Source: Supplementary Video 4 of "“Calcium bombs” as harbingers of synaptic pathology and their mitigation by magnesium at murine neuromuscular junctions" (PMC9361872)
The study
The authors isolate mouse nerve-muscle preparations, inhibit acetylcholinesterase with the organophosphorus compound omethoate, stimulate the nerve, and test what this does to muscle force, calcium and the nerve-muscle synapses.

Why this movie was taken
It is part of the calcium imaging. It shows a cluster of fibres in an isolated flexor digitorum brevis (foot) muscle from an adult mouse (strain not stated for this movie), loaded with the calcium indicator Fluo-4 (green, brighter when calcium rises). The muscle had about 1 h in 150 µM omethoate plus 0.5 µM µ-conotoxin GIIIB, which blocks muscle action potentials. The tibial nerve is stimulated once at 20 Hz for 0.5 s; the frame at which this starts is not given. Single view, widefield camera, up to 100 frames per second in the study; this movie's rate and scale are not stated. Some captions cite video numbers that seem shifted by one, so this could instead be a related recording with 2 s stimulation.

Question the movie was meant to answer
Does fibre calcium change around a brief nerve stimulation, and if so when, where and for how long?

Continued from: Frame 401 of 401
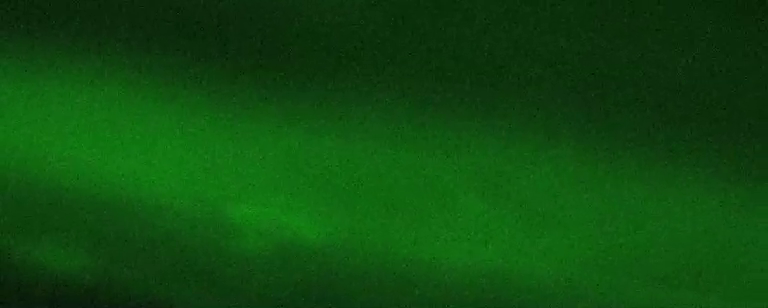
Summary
Nerve-released acetylcholine opens endplate receptors. With acetylcholinesterase inhibited and muscle action potentials blocked, lingering transmitter should prolong local depolarisation and calcium entry, while T-tubule voltage sensors can still release stored calcium if depolarised enough.

The fibres stayed quiet until a presumed stimulus marker appeared at frame 25. Fluo-4 stepped up along the lower fibre by frame 26 and climbed more slowly until the marker ended (frames 50 to 51). A focus on the fibre border grew throughout the train and kept growing without a break through frame 83, while the rest of the lower fibre levelled off. The upper fibre brightened abruptly along its length at frames 84 to 86, starting near the focus, and continued rising to about frame 120. The lower fibre peaked near frame 109. A second site peaked near frames 140 to 150, while the first faded. SERCA and buffering then probably drove a slow recovery, nearly level by frame 401.

The marker lasted 26 frames, as did the response in a companion 0.5 s recording, so one frame is probably about 20 ms. The fibre-wide step then came about 0.65 s after the train. The lower fibre was half recovered about 2 s after it, the upper fibre and first focus after about 3 s and the second site after nearly 4 s.

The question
Largely answered. Fibre calcium clearly changes: Fluo-4 is low in frame 1, rises from frame 26, is strongly focal at frame 78, is widespread at frame 118, has largely fallen by frame 265 and is still about 5 to 15% above its starting level at most sites at frame 401. The response outlasts the train by several seconds and is both focal and fibre-wide.

The movie does not prove that the foci are endplates, that calcium enters through their receptors, or that omethoate is responsible. Related work supports these links: in this muscle another acetylcholinesterase inhibitor prolonged endplate calcium signals, and µ-conotoxin alone left none (PMC9826304). The frame rate is inferred. Fibre movement, display saturation and possible bleaching prevent a firm measure of amplitude or full recovery.

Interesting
1. The upper fibre's calcium jumped along its length at frames 84 to 86, long after the train, reaching its ends about 10 ms after the stretch near the focus. Lingering depolarisation may have crossed the release threshold, the nerve may have fired again, or a giant spontaneous quantal event, commoner when acetylcholinesterase is inhibited (PMC9826304), may have triggered it. The event is fairly certain; its cause is not. Membrane potential and nerve recordings during calcium imaging would separate these.

2. A second site, around the oblique streak, peaked as the first focus faded. It could be another fibre's endplate, local contracture or store release, with focus contributing. The streak itself dims in step with the fibre around it, so it does not identify an endplate. The study's authors call a similar second region in another fibre unexplained. My confidence in an endplate is low. Labelling receptors with fluorescent α-bungarotoxin after recording, with confocal imaging, would test this.

3. The lower fibre brightened along much of its length within one frame of the first marked frame, despite µ-conotoxin. Passive depolarisation is plausible, because these fibres are under 1 mm long and nearly isopotential for synaptic potentials (PMC9826304). Incomplete block or resistant sodium channels (such as Nav1.5) could also explain it. The rise is likely real, as fibres in the companion recording also responded along their length, though movement contributes. Repeating with more toxin, tetrodotoxin-resistant channel tests and a contraction blocker would help.

